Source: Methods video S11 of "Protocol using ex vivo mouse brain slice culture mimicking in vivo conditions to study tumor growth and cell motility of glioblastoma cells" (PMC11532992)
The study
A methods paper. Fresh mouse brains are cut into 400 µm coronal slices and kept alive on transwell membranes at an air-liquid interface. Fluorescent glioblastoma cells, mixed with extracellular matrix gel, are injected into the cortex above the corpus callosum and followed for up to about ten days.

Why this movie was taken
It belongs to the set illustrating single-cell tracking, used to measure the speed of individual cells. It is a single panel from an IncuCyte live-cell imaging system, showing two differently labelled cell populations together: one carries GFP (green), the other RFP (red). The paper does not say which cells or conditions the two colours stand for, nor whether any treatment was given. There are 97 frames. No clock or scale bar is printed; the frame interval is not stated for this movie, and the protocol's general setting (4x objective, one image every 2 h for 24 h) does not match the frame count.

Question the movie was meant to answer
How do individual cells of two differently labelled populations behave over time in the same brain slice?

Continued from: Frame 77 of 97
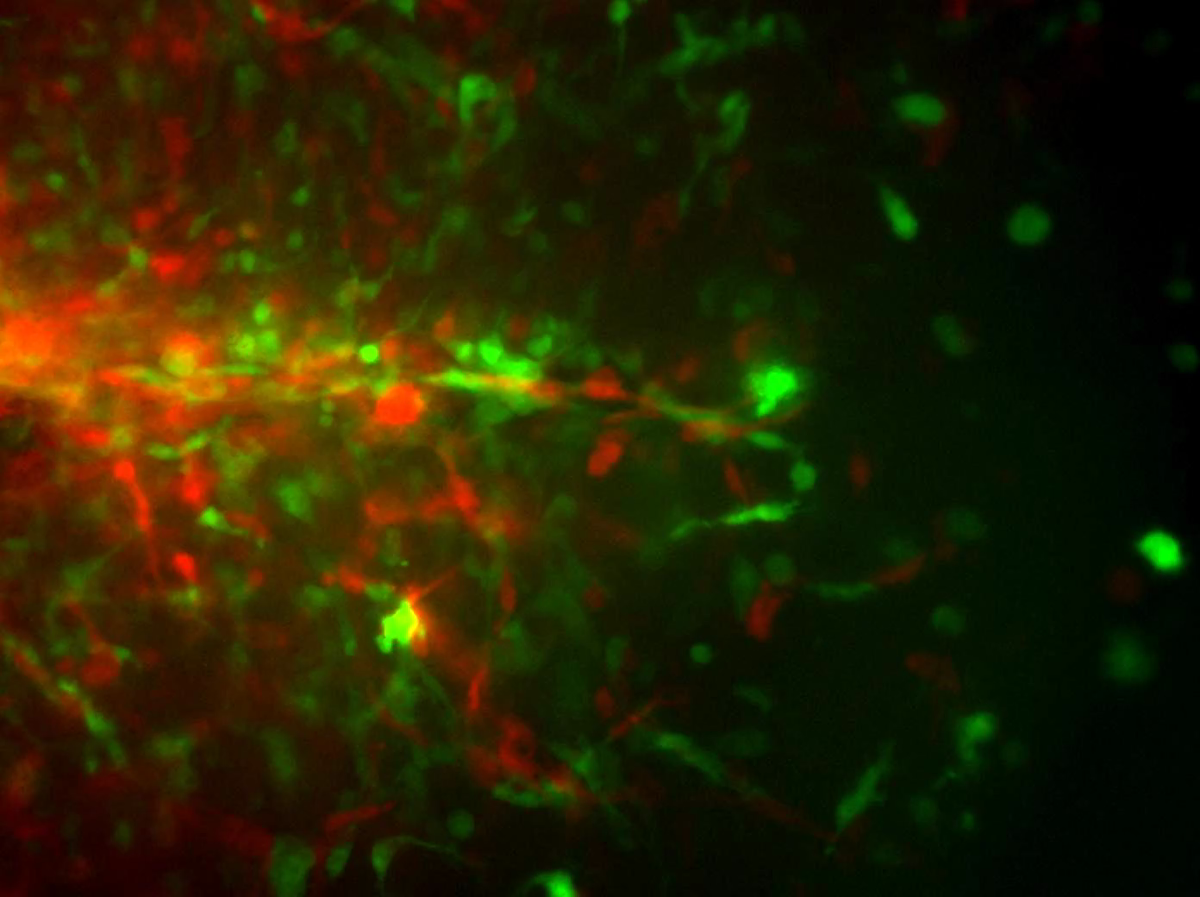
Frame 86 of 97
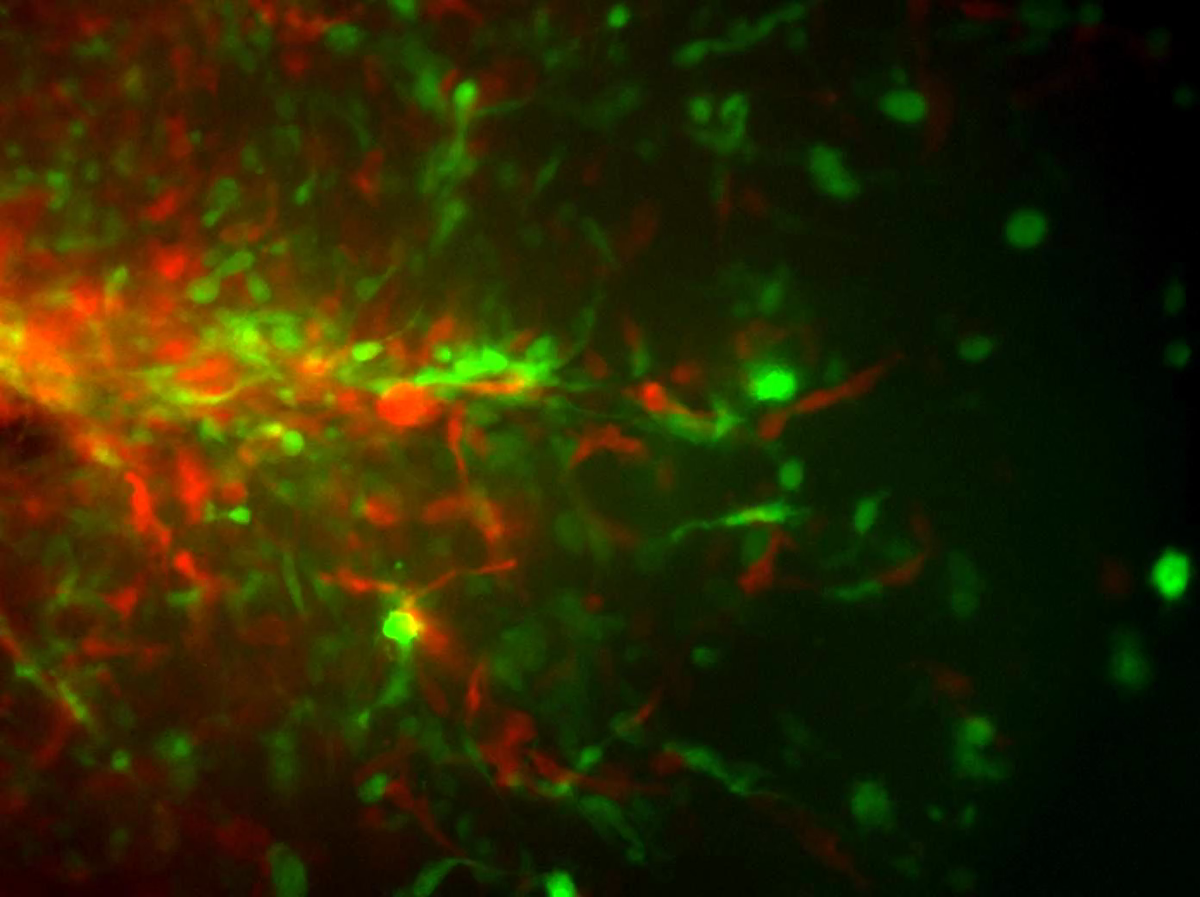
The tumor cells keep cycling between protrusion and contraction, with protrusions turning over faster than bodies move. The GFP cell just below the strand throws out a long oblique process, withdraws it, extends again and compacts, gaining only about a body width. The RFP neighbour of the inner GFP cell lengthens a process outward while that GFP cell stays compact, so their shape changes are not locked together.

Just past the bright GFP cell at the strand's tip, which smooths into a ball, an RFP spindle now stretches outward. A small RFP cell that drifted up to the axis joins its outward end. Behind it the continuous chain of cells breaks up, so the cells' alignment is temporary even if the guide persists. The two-lobed RFP cell below the strand spreads into a bent pair of elongated lobes, as two daughters re-attaching would.

Nearby, a slender GFP cell coming from the strand's tip passes a round GFP cell that stays put: they touch, overlap and part on the far side, so this is passing and not division. The lower-margin GFP spindle rounds up and stays round without visible daughters, while the overtaking GFP cell bends and moves nearly two body lengths farther inward.

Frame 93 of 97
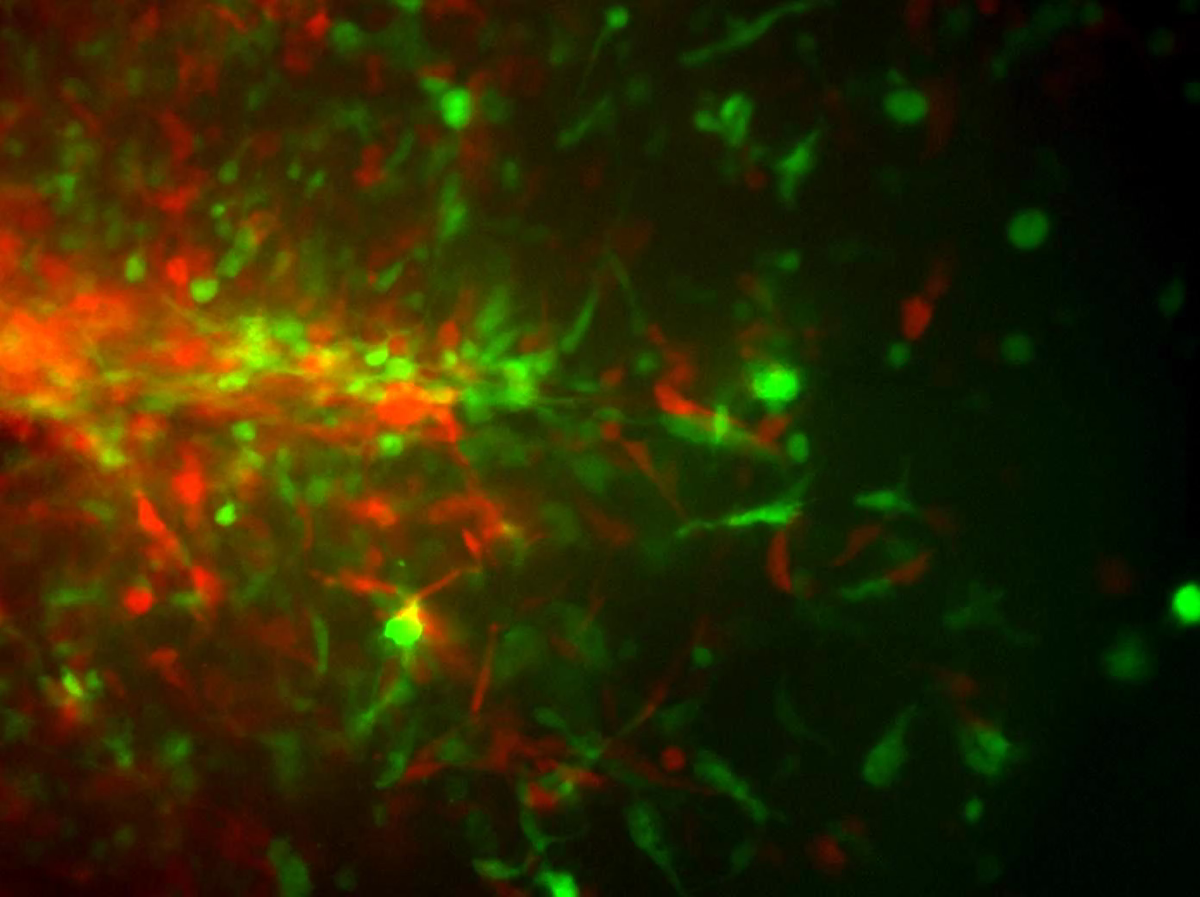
A sustained RFP move appears: the spindle beyond the strand's tip draws in its rear, pulls clear of the bright GFP cell, and advances about a body length outward and obliquely off the axis. It resolves into a compact bright RFP body with a paler one ahead, so two cells were moving in file, and a small GFP cell follows close behind. Leading-process extension followed by rear contraction would explain this, and it shows that RFP cells also leave the guide. A further RFP body stays beside the bright GFP cell.

Below the strand, the paired RFP lobes part into one compact body and one tapering into a long process, which strengthens the case that they are daughters.

At the lower margin, the rounded GFP cell re-polarises into a teardrop with a tapered process, without visible daughters, so its rounding was probably a pause rather than mitosis. The upper-margin GFP cell stretches into an angular spindle and moves farther inward, while the brightest peripheral one glides farther along and outward, still rounded.

GFP cells at the strand's tip now fan obliquely instead of lying parallel. The inner bright GFP cell stays compact in place as its RFP neighbour shortens its outward process.

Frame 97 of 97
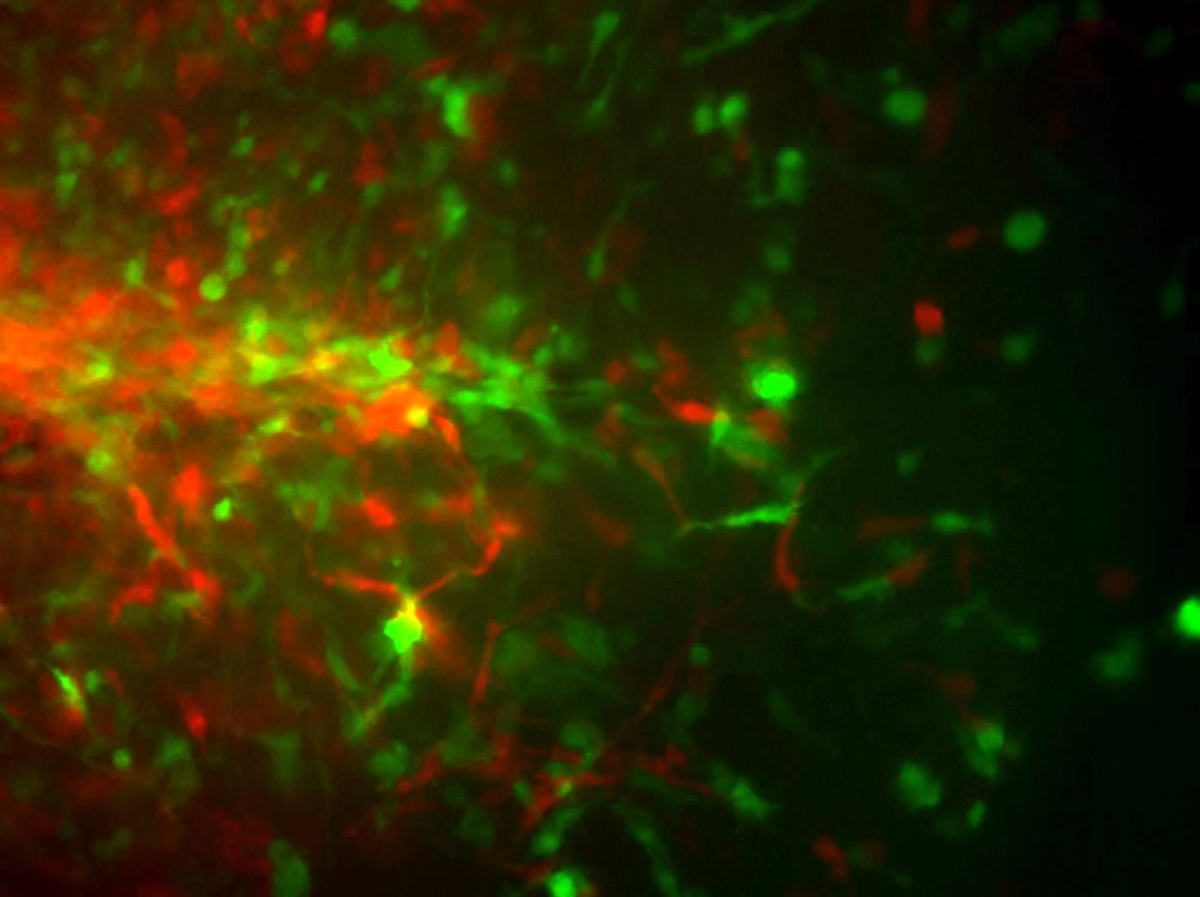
Migration is still running in short bursts in both populations as the movie ends. Well below the strand, an RFP cell stretches away from it and moves about a body length, fastest at first, then shortens as it slows. This fits extension followed by contraction. In the sparse tissue, the GFP spindle that passed the round cell also advances outward, and an RFP cell now lies nearly end to end behind it, perhaps using the same path.

Protrusion does not always set direction: the lower-margin GFP teardrop withdraws its process and rounds while its body shifts outward, away from where that process pointed. Above, a lobed GFP cell compacts beside a smaller GFP cell that was already separate, so this pair of round bodies does not mark a division.

The inner bright GFP cell regains only blunt points in place, while its RFP neighbour's process now appears continuous with another RFP body. Overall, GFP and RFP cells share these behaviours, but comparing their speeds requires tracking many cells.

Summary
GFP and RFP glioblastoma cells move through living brain tissue by repeatedly extending, contracting and repolarising. The host tissue is unlabelled and the frame interval is unknown, so times are frame numbers. At frame 1 the cells are already dispersed around a dense strand, probably organised by a fibre bundle, vessel or injection track. Between frames 33 and 56, cells of both labels extend processes along it, but others cross its axis. By frames 86–97 its tip loosens and fans out, so alignment is temporary and the strand does not advance as a steady front.

Movement comes in bursts. The inner bright GFP cell shifts about one and a half body diameters by frame 17, then mostly rebuilds its arms in place. The longest clear traveller is a slender GFP cell that leaves the strand's tip near frame 27, slides past a bright stationary GFP cell (frames 37–46), overtakes a paler one (frames 57–66), about ten body diameters from its start, then turns back inward. The brightest peripheral GFP cell moves little between frames 33 and 56, then travels about six body diameters along the margin by frame 97. RFP cells pull free beyond the strand after frame 86. Rounding is often reversible, but each label has one strong, unproven division: a GFP ball that becomes two bodies (frames 62–67) and an RFP ball that pinches in two (frame 76) and parts by frame 93.

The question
The movie answers this partly. Cells of both populations intermingle, extend processes, retract, round up and travel in bursts, and both include cells that stay put and a likely division. Frames 33 and 56 show both labels along the strand; frames 27–97 hold the two long GFP journeys, and frames 86–97 the RFP cells leaving the strand's axis. Differences between individual cells look at least as large as any difference between labels. Both conspicuous long travellers are GFP-positive, but their brightness makes them easy to follow. The movie cannot show whether speeds differ: that needs many tracks, a known interval and scale, and replicate slices. The identities behind the labels are also unknown.

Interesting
1. The brightest peripheral GFP cell travels far between frames 56 and 97, whereas a nearby round GFP cell barely moves, so whole-slice drift cannot explain it. Its fastest leg (frames 56–66) has a short leading process, and it then glides on more slowly while mostly rounded. It may switch from process-led to amoeboid-like migration, or be carried locally in the later part. Confidence is high for displacement, low for mechanism. Tracer beads, depth imaging and acute myosin II or ROCK inhibition would help separate these.

2. A GFP spindle with long processes below the strand's tip stays elongated in nearly the same place from frame 1 to 97. It may be anchored to a vessel, fibre or other cells, so elongation is a poor proxy for migration. Confidence is high for persistence, low for anchoring. Vessel, myelin and adhesion labels, followed by laser cutting of a process, would test it.

3. The RFP neighbour of the inner GFP cell carries long arms at frames 86–97, one apparently continuous with another RFP body. This could be a tumor-cell network like the microtubes known from other glioblastoma work (PMC10847113), or simple overlap. Confidence is low. High-resolution membrane imaging, calcium imaging and gap-junction dye transfer could decide.

